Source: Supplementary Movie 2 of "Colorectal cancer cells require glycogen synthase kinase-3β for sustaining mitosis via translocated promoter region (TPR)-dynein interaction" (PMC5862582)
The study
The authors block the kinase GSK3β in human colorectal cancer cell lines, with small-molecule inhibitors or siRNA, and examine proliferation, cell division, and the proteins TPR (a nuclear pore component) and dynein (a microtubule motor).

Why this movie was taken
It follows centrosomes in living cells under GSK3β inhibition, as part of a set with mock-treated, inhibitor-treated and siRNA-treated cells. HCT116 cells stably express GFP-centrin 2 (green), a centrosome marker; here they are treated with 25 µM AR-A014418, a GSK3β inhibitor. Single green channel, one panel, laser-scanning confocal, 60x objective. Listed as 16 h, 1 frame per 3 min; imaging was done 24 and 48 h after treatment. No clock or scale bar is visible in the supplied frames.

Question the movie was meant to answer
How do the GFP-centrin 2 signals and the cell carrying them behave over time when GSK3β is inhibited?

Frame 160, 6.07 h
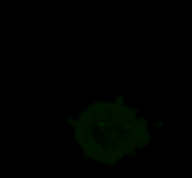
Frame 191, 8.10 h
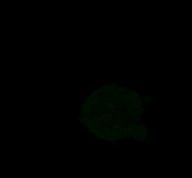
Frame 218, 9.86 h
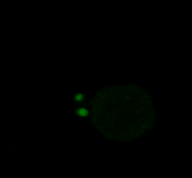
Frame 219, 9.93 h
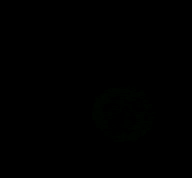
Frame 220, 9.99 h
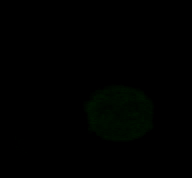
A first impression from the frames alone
One bright centrin focus sits at the cell's centre just as the nucleus loses contrast: a possible monopolar phase. Seen in frames: until about 6.1 h the foci lie at the edge of the GFP-poor nucleus. At 6.86, 7.31 and 7.77 h the dominant focus lies almost at the geometric centre of the round cell, and at 6.86 h a weaker one lies about a fifth of a diameter away. The nuclear area fades in the same period. Established knowledge: unseparated centrosomes make a monopolar spindle that centres in a round cell, and pole separation depends on Eg5 and dynein, the latter being a protein of this study. Inference: the cell may have entered mitosis late, at about 6.7 h and well after rounding, with poles that failed to separate. This would reconcile rounding around a closed nucleus with a later mitotic-like state. The notes considered only bipolar and multipolar spindles.

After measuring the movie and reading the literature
Central centrin spot does not prove one-poled division
In one drug-treated cancer cell a bright centrosome spot sits near the middle for about an hour as the nucleus fades, but a second separate spot appears in part of that hour and spots had been near the middle earlier beside an intact nucleus, so a failed, one-poled cell division is neither shown nor excluded.

The decisive tests cannot be run: this movie has no chromatin or tubulin channel, no depth information and no mitotic marker. Everything below concerns one cell.

The claim is that at 6.9-7.8 h a rounded HCT116 cell treated with a GSK3β inhibitor places a single centrin focus at its centre as its nucleus disappears, as in a monopolar spindle. The central focus is real: in 7 of 16 frames the dominant focus lies 0.11-0.21 radii from the centroid, 20-44 times above noise. The GFP-poor nuclear area also loses contrast, unevenly and while the imaged profile moves and shrinks. The title card confirms Movie 2.

Two observations weaken the reading. First, a second focus lies up and to the left, 0.34-0.56 radii away in frames 172, 177, 178 and 180. Against control windows in the same cell it is clear in 1 of the 7 central frames, weak in 3 and absent in 3 (184, 186, 187). The early part therefore shows separated foci; the late part does not contradict a single one. Second, foci were already within 0.21 radii in four frames at 4.6-5.3 h, when the nucleus was sharp. The later visit is, however, closer to the centre and longer.

Around the central focus, GFP-poor zones lie on two opposite sides in 7 of 7 frames rather than in a ring. I read these as nuclear lobes, but a chromosome mass seen edge-on could look alike, and only 1 of 4 earlier central frames has this pattern. A ring measure cannot decide, since an intact nucleus gives a deeper dip. Brightness of the two foci is not anticorrelated, so different depths are inferred.

My preferred account, about 60%, is separated centrosomes beside nuclear lobes of a rounded, probably dying cell, one projecting centrally. A tilted bipolar or multipolar mitosis (about 18%) and a monopole, possibly with spare centrosomes (about 15%), remain open.

None of three other GFP-centrin movies shows the event, but each has one or two cells and the mock movie drifts out of focus.

The source text says only that foci move back and forth until mitotic death. Its fixed images already contain both candidate pictures after this drug: centrosomes in nuclear clefts and one-pole, horseshoe or rosette-like mitoses. Earlier work with the same inhibitor found prolonged mitosis with bipolar spindles (PMC1976608). What would be new is only the late timing, in one cell. The central focus is genuine, the monopolar interpretation is not supported, and interest is low.

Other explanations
1. Monopolar mitosis (the finding), about 15%. For: 7 of 16 frames with a central focus, 3 of 7 alone; nucleus fades; GFP about 20% lower around it; the paper pictures rosette- or horseshoe-like chromosomes after this drug (Supp Fig 8A HCT116, Supp Fig 4B SW480). Against: clear second focus in 172, 177, 178, 180; the ring test is non-specific, since intact-nucleus frames 141-150 give a deeper dip (0.63 against 0.79); centring lasts about 1 h (3.9 min per frame) although the cell stays round for 8 h more. Spare centrosomes off a monopole cannot be excluded.
2. Tilted bipolar or multipolar mitosis with one pole projecting centrally, about 18%. For: two separated foci, fading nucleus, aberrant spindles in the paper. Against: no plate resolved, no anaphase to 16 h, uneven contrast loss.
3. Change of optical section and low signal as sole cause of the fading, about 7%, and probably a contributor. For: centroid shift, shrinking outline, falling intensity. Against: the focus itself stays sharp.
Cell death is compatible with the leading account (blebbing, shrinkage, dimming) but was not tested.

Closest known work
Nearest: PMC5862582 (source, opened): same line, drug and movie; pictures one-pole-like, rosette-like and multipolar figures and centrosomes in nuclear clefts in fixed cells. What is left is only the live timing in one cell, whose cause is undecided.
PMC1976608 (opened): GSK-3 inhibitors including AR-A014418 prolong mitosis (NEB to anaphase 92.9 min with AR-A014418 against 25.4 min); bipolar spindles form and some chromosomes stay mono-oriented near poles. Same inhibitor, different cells (DLD-1 for the live work seen); 'monopolar' there describes chromosome attachment, not spindle shape, so it argues against monopoles as the usual outcome.
Leads only, search openings not opened: PMC7262599 (separated centrosomes congress to a central position under the nucleus) and PMC10140047 (BICD2 phosphorylation, dynein and centrosome separation).

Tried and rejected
Ring of GFP exclusion as a chromosome rosette: non-specific, deeper with an intact nucleus. Anticorrelated brightness as proof of different depths: failed (rho 0.13, p 0.64). Second focus in every central frame: failed, 4 of 7 only, 1 of them clear. Same two-lobe geometry at the earlier central visits: failed, 1 of 4. Mock cell as positive control for nuclear breakdown: contrast 0.40 (frame 76) to 0.67-0.84 (frames 80-81), then focus drift, so qualitative only. Wrong movie: excluded by title card. Pixel size unknown, so distances are in cell radii.

